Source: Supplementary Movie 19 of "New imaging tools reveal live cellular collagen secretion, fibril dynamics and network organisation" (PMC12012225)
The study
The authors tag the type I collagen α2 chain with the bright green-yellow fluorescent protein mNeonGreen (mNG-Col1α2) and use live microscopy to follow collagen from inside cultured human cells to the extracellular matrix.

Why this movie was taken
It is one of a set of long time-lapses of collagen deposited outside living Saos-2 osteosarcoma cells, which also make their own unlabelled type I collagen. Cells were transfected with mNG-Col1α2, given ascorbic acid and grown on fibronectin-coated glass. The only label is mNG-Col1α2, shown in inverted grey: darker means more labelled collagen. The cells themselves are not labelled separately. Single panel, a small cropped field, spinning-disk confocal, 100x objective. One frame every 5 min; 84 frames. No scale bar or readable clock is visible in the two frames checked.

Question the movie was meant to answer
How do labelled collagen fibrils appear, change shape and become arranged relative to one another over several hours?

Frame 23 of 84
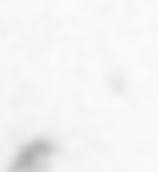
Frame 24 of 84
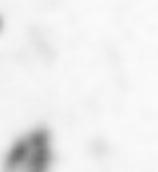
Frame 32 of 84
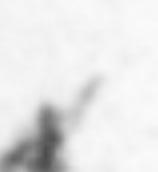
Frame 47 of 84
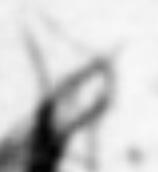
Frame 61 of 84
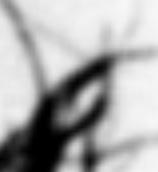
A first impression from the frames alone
A free bundle tip curls through a large arc and closes a loop, with a denser spot where the ends meet. Within about 10 minutes the straight bundle of frame 34 hooks (frame 36) and bends back; at frame 38 its end carries a compact denser spot facing a weaker strand from the base. By frame 41 the two form a closed loop and the new lower limb is nearly as strong as the upper one. The apex also moved back toward the base, so material was redirected and not only added. A stiff fibril would be hard to bend so tightly, so the bundle may be thin and young, or bent by a cell. The dense spot could be a frayed end, a captured aggregate or an adhesion site. Loop closure then fixes the layout for the rest of the movie.

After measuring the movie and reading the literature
Young collagen strand folds over into a loop
In one event, a freshly laid collagen strand bent back on itself within about five minutes, faster than any growing tip measured alongside it, and joined its own base to make a loop that then thickened; the authors already show and describe this loop.

Untested: depth, and the cause of the movement. There is one plane, no cell label, and five minutes between frames. Everything below rests on one loop.

A thin labelled collagen strand springs from a dark bundle, swings and kinks for about half an hour, then in frames 35-37 bends over and lands near its own base. The gap stays open and its rim darkens. The first reader's description holds: the turn grows from 11-15 degrees to 95-123, a denser end persists for four frames (51-70 grey levels, noise 1.5-3), and the lower limb equals the upper at frame 41. One correction: a faint complete circuit already exists in frame 37.

Growth or movement? Between frames 36 and 37 the end moved about 50 pixels, roughly 3.3 micrometres by the Fig. 9C bar, while the traced strand lengthened by 0.4 to 1.6 micrometres. The bend retreated about 1.8 micrometres. Two growing tips used as controls never moved 40 pixels in 48 intervals; their maximum was 27. The published growth rate is 0.10 micrometre per minute. Against pure folding, the strand's total signal rose 67% and then 28% in the two key steps, more than the bundle's 8% and 17%. The frame-37 tip was also chosen by eye, because automatic tracing was unstable there. So I read it as folding of an existing young strand with deposition alongside, at about 65%. Adhesion, cell pulling and flow are inference.

A second strand may have helped to close the loop. In frame 36 a spur sits beside the base while the tip is far away. Single-frame blobs of that brightness are common, and from frame 37 the folded strand could supply the signal. I put this at about one in four.

Elsewhere, 0 of 5 movies showed a growing tip folding back into a closed loop in the frames sampled; one, MOESM24, showed existing fibrils moved into hooks and loops.

The source paper already reports this event in the Movie 19 legend, Fig. 9C, the Results and Fig. 10, and its Discussion suggests nascent fibrils are highly flexible. Another group saw collagen loops pulled by migrating fibroblasts. What is left is small: in this one example tip growth alone does not fit, and the dense spot, which resembles the foci of Fig. 8, stays unexplained. Low interest.

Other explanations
1. Growth curling round as the sole mechanism (the plain reading of the Movie 19 legend). For: contour lengthens and signal rises over frames 33-37. Against: 50 px in one interval, apex retreat, 0 of 48 control intervals that fast. About 10-15%; growth plus folding is likely.
2. Two-strand closure: the folded tip meets a second strand leaving the base. For: a spur of 28 levels at about (84,113) in frame 36 while the tip is far off, 9 levels between them; then linked to the bundle at 23, 35, 45 levels in frames 37-39; lower-limb signal 188 in frame 35, 6,585 in 36, 16,329 in 37. Against: one-frame blobs this bright are common (15 of 980 null boxes, 0 for three frames running); the same region exceeded 20 levels in 7 of 35 earlier frames; from frame 37 the signal may be the folded strand itself. About 30%; compatible with folding.
3. Fibres merely overlapping in projection, no curling. Against: continuous traced strand through frames 35-37 and stable shared outline. Depth was not imaged, so untested. About 15%.
4. Dense spot: strand end turned along the optical axis, captured aggregate, or contact node like those in Fig. 8. It persists four frames, so it is not a passing particle; otherwise cannot tell.
5. Drift, splice or display artefact: rejected.

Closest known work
PMC12012225 (source, opened): the same event and loop. Left as new: only a measurement that this tip outran growth, and the untested possibility of a second strand.
PMC12595305 (opened as passages): Dendra2-collagen I fibroblasts; looped fibrils engulfed by the cell body and often pulled by migrating cells. Same: cell-associated loops. Differs: no closure at a growing tip in the passages read.
PMC6759523 (opened as passages): GFP-collagen in osteoblast-lineage cultures, local fibril motions from cell forces. Differs: no loops in the returned passages.
PMC6080847 (abstract opening only): zebrafish collagen-GFP deposition; no loops in the part returned.

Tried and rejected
Drift as the cause of the curl: too small. Polar map for a closure front: frame 37 fills nearly the whole circuit at once, so direction of closure is not resolved. Null boxes to call the frame-36 spur a strand: inconclusive. Conservation of signal as proof of folding: came out against pure folding. Automatic tip tracing of the loop strand itself in frame 37: jumped between (120,98) and (76,124) with threshold, so the frame-37 tip is the manually chosen dense spot. Minimum radius of curvature (2-8 px in frames 36-41) is below optical resolution, so no bending-stiffness claim. First segmentation of MOESM17 gave broken tracks; redone in a check. Searches for fibril bending returned mostly DNA work.

